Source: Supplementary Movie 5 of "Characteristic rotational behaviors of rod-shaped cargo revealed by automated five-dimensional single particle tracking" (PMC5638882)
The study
The authors use differential interference contrast (DIC) microscopy to follow the position and orientation of single gold nanorods (40 × 80 nm in most experiments) coated with transferrin, as they interact with living A549 human lung cancer cells and are taken up by clathrin-mediated endocytosis.

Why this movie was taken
It is one of several clips of the same nanorod, filmed minutes after it first appeared on the membrane of a cell expressing EYFP-clathrin. This clip is a single greyscale DIC view; EYFP is not displayed as a separate channel, although the microscope was at times toggled briefly to fluorescence. A nanorod appears as a tiny spot with bright and dark parts on grey; their intensities depend on its orientation, so flickering reports rotation. The nanorod followed is the left member of a close pair of spots below the centre; the right one is described as a cell feature of constant contrast, useful as a reference. Exposure was 33 ms in most experiments; this clip's frame interval, clock and scale are not given.

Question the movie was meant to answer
How do the rotation and position of the nanorod behave over time at this stage of its interaction with the cell?

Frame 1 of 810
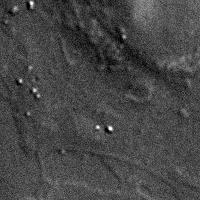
A living A549 cell is handling a transferrin-coated gold nanorod. Transferrin on the rod can bind several transferrin receptors, which adaptors such as AP2 gather into clathrin-coated pits; the coat bends the membrane inward and dynamin cuts the vesicle free. In other work, pits usually finish within a minute or two, although bulky, multivalent cargo can take longer. Each extra receptor bond should restrain the rod's rotation, while membrane drift, pit curvature, scission or motors pulling on a vesicle could each turn or move it. Rotation therefore reports how the cell holds its cargo, which position alone would miss.

The rod is now within the thin, spread part of the cell, minutes after it first appeared on the membrane. It shows a strong bright part and hardly any dark part, so it is held, at least for this exposure, at an angle favouring the bright side. The neighbouring cell feature shows both, as a constant reference should. Other compact spots are probably vesicles, granules or further rods, and the faint ridges probably membrane folds or cell borders. One frame cannot show whether the rod is locked or turning, and without the EYFP signal I cannot say whether it is still in a clathrin pit or already internalised.

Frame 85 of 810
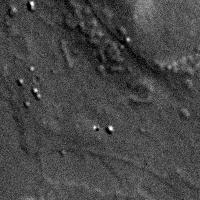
The cell is holding the rod in place, and the rod's free swivelling slows partway through the interval. Until about frame 51 the rod flips repeatedly between nearly all bright, mostly dark and mixed states, often between neighbouring samples, while the cell feature beside it keeps its contrast. The rod's long axis is therefore turning through large angles. From about frame 53 it becomes calmer: it stays a paired bright and dark spot, weak at first and then stronger, and only wobbles, ending with its bright part on the side away from its neighbour. It barely changes place, and part of that small shift may only be its changing halves.

Probably a few flexible receptor bonds let it swivel on the membrane at first, and further bonds then limited it; a vesicle with room to turn could explain the early phase too. The remaining wobble means the rod is not yet firmly locked.

Elsewhere, a small granule stays put at first, then travels about two of its own widths toward the group of granules near it, probably motor-driven. The rod shows no such transport.

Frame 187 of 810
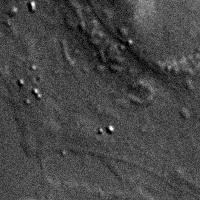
The cell, or thermal motion within a loose tether, has now moved the rod about one spot-width, partly toward the neighbouring feature and partly sideways, and the rod's rotation then becomes tightly restricted. For the first third of the interval the rod stays where it was, with bright and dark parts in the opposite order to its neighbour's. Around frames 117–121 the order swaps, and the rod then creeps to its new place until about frame 160 while its contrast fluctuates; after that both gap and contrast are steady. The feature itself stays put apart from slight drift of the whole field. The swap may exaggerate the shift, but the midpoint of the bright and dark parts moves too.

Probably new receptor bonds or a tighter membrane pocket turned and pulled the rod, then limited its turning. A short pull by actin or a motor on a vesicle could also have moved it, though sustained transport is not evident. Nothing here identifies scission. Nearby granules only jiggle, so the displacement seems local.

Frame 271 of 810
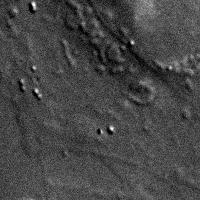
The cell now keeps the rod at one site and within a narrower range of orientations, supporting the earlier reading of restricted rotation. In every sample the rod keeps its dark and bright parts in the same order as its neighbour's; the dark part strengthens from about mid-interval, and the gap between them barely changes. The rod has probably settled at a new angle, perhaps because more transferrin receptors hold it or the membrane pocket fits more closely. Part of this may be focus, since other structures sharpen around the same time. Brief turns between samples remain possible, and restricted rotation alone cannot distinguish a maturing pit from a snug vesicle.

Transport continues elsewhere in the cell. In the granule group, a small granule stays put early, then travels steadily, about two of its own widths, to lie beside another granule. That is probably a motor pulling along a microtubule; contact does not show fusion. The rod shows no comparable run, so it is probably still anchored or not coupled to active motors.

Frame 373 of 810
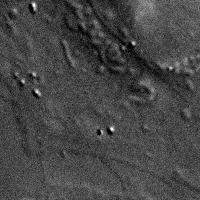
The cell still holds the rod in one place and within a narrow range of orientations, which extends the restricted state seen since the rod moved closer to its neighbour. In every sample its strong dark part stays on the same side of a smaller bright part, with only modest changes in strength. Its tiny shift is matched by the neighbouring feature, so it is probably field drift or focus. Several receptor bonds or a close-fitting membrane probably hold it, whether in a pit or a snug vesicle; fast turns between samples could be missed.

Traffic in the granule group continues, so the rod's stillness is local. Two granules that lay together overlap, then separate, one now on the opposite side of the other. Their identities are uncertain while they overlap, but separation argues that the contact was not fusion. Another granule advances over a width toward the group, mostly early, then slows. Motors on microtubules probably drive both, and the rod shows no such coupling.

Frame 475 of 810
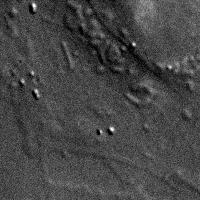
The cell continues to hold the rod at one site and near one orientation, so the restricted state persists through another interval. In every sample the rod's dark part lies on the same side of its smaller bright part, with only modest changes in strength, and its gap from the reference feature barely changes. A stable set of receptor bonds or a snug membrane pocket would explain this; nothing marks scission or the start of transport, and brief turns between samples remain possible.

The surrounding cell stays active. A ring-like structure between the rod and the granule-rich region gradually reshapes: its lower rim straightens and stands out more as its far side weakens. It could be a curved mitochondrion or a large vacuole being deformed, though focus may contribute. In the granule group, one small granule fades, probably by leaving the focal plane, while the others shift only slightly, without the longer runs seen earlier. The rod's stillness therefore probably reflects local anchoring rather than a quiescent cell.

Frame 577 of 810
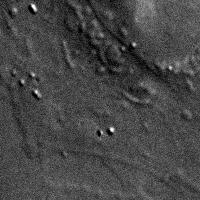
The cell still holds the rod at one site and near one orientation. In every sample the dark part stays on the same side of the bright part, and the rod's tiny shift is shared by the reference feature. The dark part becomes somewhat stronger in the later samples, which could be a small tilt or turn within the restraint. Focus may contribute, because other compact spots also change appearance. Nothing suggests a return to free swivelling or the start of transport, so a stable multi-receptor attachment or snug vesicle remains likely.

Nearby organelles do change shape. The lower rim of the ring-like structure, which had been straightening, now bows into a longer, continuous crescent, and a separate slender, nearly straight organelle gradually curves. Both could be mitochondria flexed by motors or cytoplasmic flow, although their identity is unproven. In the granule group, a faint granule becomes distinct again at the outer edge; if it is the one that faded earlier, that supports movement through focus rather than loss.

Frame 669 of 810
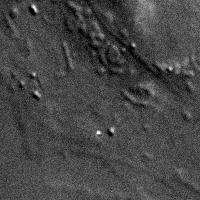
The cell's hold on the rod is abruptly lost, ending the long stretch near one angle. From about frame 595 the rod's small bright part wanes until it is almost wholly dark, probably a slow tilt, though a slight focus change may contribute. Between frames 625 and 627 it flips to strongly bright, then settles for about ten frames or more as a bright part beside a dark one, in the opposite order to its neighbour's. From about frame 649 it turns repeatedly, passing through dark, bright and mixed states before ending bright. The reference feature keeps its order of bright and dark, so focus cannot explain these reversals. The rod stays at its site; its slight apparent shift is about what swapping halves would produce.

Rotation without travel probably means that some receptor bonds broke or rearranged, or that the surrounding membrane twisted or loosened. The brief pause at a second angle suggests release in more than one step. Scission could also release a rod this way, but nothing here identifies it. The earlier hold was therefore reversible.

Nearby, the crescent and the slender organelle straighten again, consistent with flexible mitochondria.

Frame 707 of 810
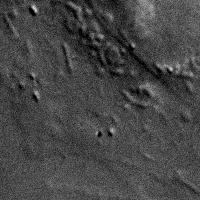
The cell still holds the rod in place but lets it swivel freely. The rod leaves its bright state through a mixed one, stays mostly dark for several frames, brightens, flips dark and bright again in quick succession, holds bright around frames 697–701, then returns to dark. The gap to its neighbour barely changes, so this is rotation without transport. The reference feature fades by about a quarter, as do the peripheral granules, so focus is drifting slowly; the rod's bright and dark extremes stay as strong as before, so drift does not produce its reversals.

The attachment has probably loosened, through fewer receptor bonds or a roomier membrane pocket, so that thermal motion can turn the rod. The runs of dark or bright frames suggest either brief pauses at favoured angles or chance in an irregular motion. Scission followed by rotation in a tethered vesicle is possible, but the rod makes no directed run, and without the clathrin signal a loosened pit is equally plausible. Nearby organelles keep their places, so the release looks local.

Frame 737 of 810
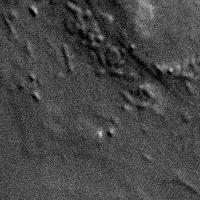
The cell keeps the rod at its site while the rod goes on swivelling, so the loosened hold has lasted rather than being a brief slip. The rod passes from mostly dark to paired bright and dark parts, to strongly bright, through weaker and mixed states, and back to bright, while the gap hardly changes. The earlier runs of dark frames do not persist, which weakens the idea of pauses at one favoured angle.

Thermal motion on a few flexible receptor bonds, or inside a roomy tethered vesicle, would explain this irregular turning. The weak mixed states may be out-of-plane tilt or turning within an exposure. Scission could have freed the rod to rotate, but a loosened pit fits equally well, and no directed run points to motor transport. Orientation is largely lost from one sampled frame to the next, so the turning is fast compared with this sampling and no rate can be given.

The reference feature and nearby granules keep their places and their order of bright and dark but fade together, as the slow focus drift continues; the weakening of the crescent-shaped organelle probably belongs to the same drift.

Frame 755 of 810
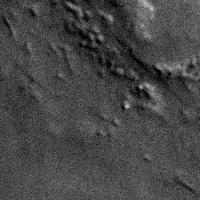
The cell is still letting the rod swivel in place while the view drifts to another depth. The rod goes from bright to a compact bright spot with some dark, then dark, weak and mixed, strongly bright, dark, weak, strongly bright again, and finally faint and mixed. Such reversals at one site extend the loosely held state, probably through a few flexible receptor bonds or a roomy tethered vesicle.

The reference, the slender organelle and the peripheral granules fade further through the interval, while a granule beside the ring-like structure sharpens, so the focal plane is moving. The rod does not fade with them: it is strongly bright only two movie frames before the end, when the reference is already weak. Its faintness in the last sample is therefore probably a passing orientation, such as tilt out of the plane, as in its earlier weak states; it should not be read as detachment or uptake. The dark states do look weaker here, so focus affects them too. The lower rim of the ring weakens, but this cannot be taken as organelle remodelling. No directed run is visible.

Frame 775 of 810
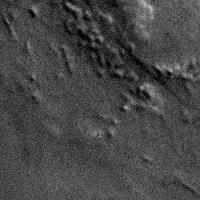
The cell still holds the rod at its site and still lets it turn: it reappears in the same place, so its faintness at the previous frame was neither detachment nor sustained transport. It shows a diffuse bright spot that brightens, drops to a dark state around frames 761–763, becomes intensely bright with a broad halo around frames 767–771, then falls to weak mixed contrast and ends faint and mostly bright. The reference stays nearly invisible through the intense state and starts to return only afterward, along with the slender organelle and peripheral granules, while the granule beside the ring-like structure weakens; the focal plane is moving back.

The dark state between two bright ones, with the reference faint throughout, is best read as continued rotation. The halo suggests the rod is itself out of focus, and gold probably scatters strongly enough to show when the feature does not, so its brightness says little about its depth. Loose tethering remains plausible, but uptake cannot be inferred.

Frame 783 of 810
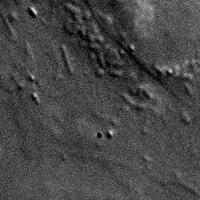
The cell still holds the rod at its site while letting it turn. With the focal plane returning, the rod goes from a diffuse bright patch to an irregular bright spot, then a small bright point with a little dark. Within two movie frames it then flips to a strong, compact dark spot, and it is still dark at the end. The reference feature sharpens gradually and is already visible before the flip, keeping its order of dark and bright, so refocusing alone cannot explain the reversal. The rod probably turned quickly on a few flexible receptor bonds or within a roomy tethered vesicle; two dark samples do not establish renewed locking.

The rod and reference are now both compact again, so nothing places the rod clearly deeper in the cell. Peripheral granules and the slender organelle sharpen too, while the granule beside the ring-like structure fades, as expected from refocusing rather than traffic. The rod's gap from its neighbour shows no directed run, and scission remains unresolved.

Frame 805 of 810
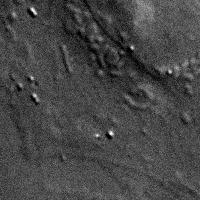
The cell is still holding the rod loosely at one site, and with focus now fairly steady the swivelling is easier to trust. The rod stays dark at first, weakens to a small bright point, returns to strong dark, passes through a mixed state, becomes intensely bright, then ends as a weaker bright spot. The reference feature keeps its order of dark and bright throughout, so these reversals are the rod turning, and the earlier dark samples were not renewed locking.

The slightly wider gap from the reference is about what swapping dark for bright halves would give, so no transport is evident. Thermal motion on a few flexible receptor bonds, or inside a roomy tethered vesicle, remains the likeliest cause. The restraint has therefore not returned as the clip nears its end, but whether it was lost through bond rearrangement, a loosening pit or scission stays unresolved. The granules hold their places and the crescent-shaped organelle changes little, so the turning is local.

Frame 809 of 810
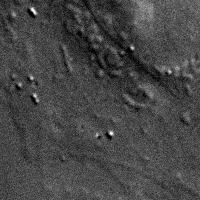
The cell ends the clip still holding the rod loosely at one site. The rod goes from a small bright spot to a compact, almost wholly dark one, and within the next two movie frames to a bright part beside a dark one, in the opposite order to its neighbour. The reference feature keeps its order and the gap barely changes, so the rod is turning without transport. The last state is too brief to show renewed locking. The crescent-shaped organelle, peripheral granules and other organelles do not shift in step with that last flip, so no refocus or jump of the view is needed to explain it; the rod itself turned quickly.

Over the clip, the rod swivelled, calmed, became tightly restricted after a small displacement, then was released. Reversible receptor bonds or a changing membrane pocket probably explain this; nothing here establishes scission or uptake.

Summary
A549 cells capture transferrin-coated rods through transferrin receptors. In other work, receptor clusters enter clathrin pits that dynamin cuts free; bulky cargo prolongs this, as with virus-containing pits lasting about 110 s against 51 s for pits without virus (PMC2667253). The number of receptor bonds and the fit of the membrane should set how freely the rod turns.

Only frame numbers are available for timing. The rod swivelled rapidly in place until about frame 51, then calmed to a wobbling bright-and-dark pair. Between about frames 117 and 160 it swapped the order of its parts, moved about one spot-width and became tightly restricted. It then stayed near one orientation until frame 625. It flipped between frames 625 and 627, paused at a second angle until about 647, and swivelled rapidly from 649 to the end. Focus drifted from about frame 640, was worst around 753–771 and recovered by about 790; the rod kept turning through it. The rod never made a directed run. Comparing its bright states before and after the hold, I find no lasting approach to its neighbour, only a sideways displacement of more than half a spot-width.

Meanwhile granules travelled and organelles flexed nearby. Changing receptor bonds or a changing membrane pocket probably explain the rod's behaviour; scission and uptake were not shown in this clip.

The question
The rod rotates, is restricted, then rotates again, while staying at nearly one site. During the hold (frames 157–625) no sampled frame shows a reversal; after frame 649 its orientation is largely lost between samples two frames apart. The reference keeps its order of bright and dark when visible, so the reversals are rotation. Rotation and position are largely uncoupled: large turns occur without transport, although a small displacement accompanied the onset of restraint.

The authors' file description reads the regained rotation and translation as the vesicle being cut from the membrane. The regained rotation is clear here; a regained translation is not, since bright states after release scatter no more widely than early ones. In Supplementary Movie 7, showing the same field, the rod travels many spot-widths from the reference, a clear contrast with this clip. That is compatible with scission around this stage but does not time it, and a loosened pit fits this clip equally well. The clathrin state remains unknown, and the unknown frame interval prevents a rotation rate.

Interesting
First, the rod entered restraint gradually, calming, reorienting and shifting over about a hundred frames, but left it within two frames, without a directed run. Progressive bond formation or pit closure followed by one sudden event, such as scission or loss of a last strong bond, could explain this. I am fairly sure of the sequence and unsure of the cause. Simultaneous clathrin and dynamin imaging, varied transferrin density, or dynamin inhibition could test it.

Second, granules met, overlapped and separated (frames 271–373), while longer runs became rare afterward. Contact without fusion, followed by tethering or motor pausing, is possible. I am fairly sure they separated, but less sure of identities or of a real slowdown, since focus varies. Rab5, Rab7 or LAMP1 labels and nocodazole could test this.

Third, the ring-like structure's lower rim became a crescent while a slender organelle bent and straightened (frames 475–669). Both may be flexible mitochondria, or the ring a deforming vacuole. I am moderately sure of the shape changes and unsure of identity. Mitochondrial and endosomal dyes with z-stacks would separate reshaping from focus.

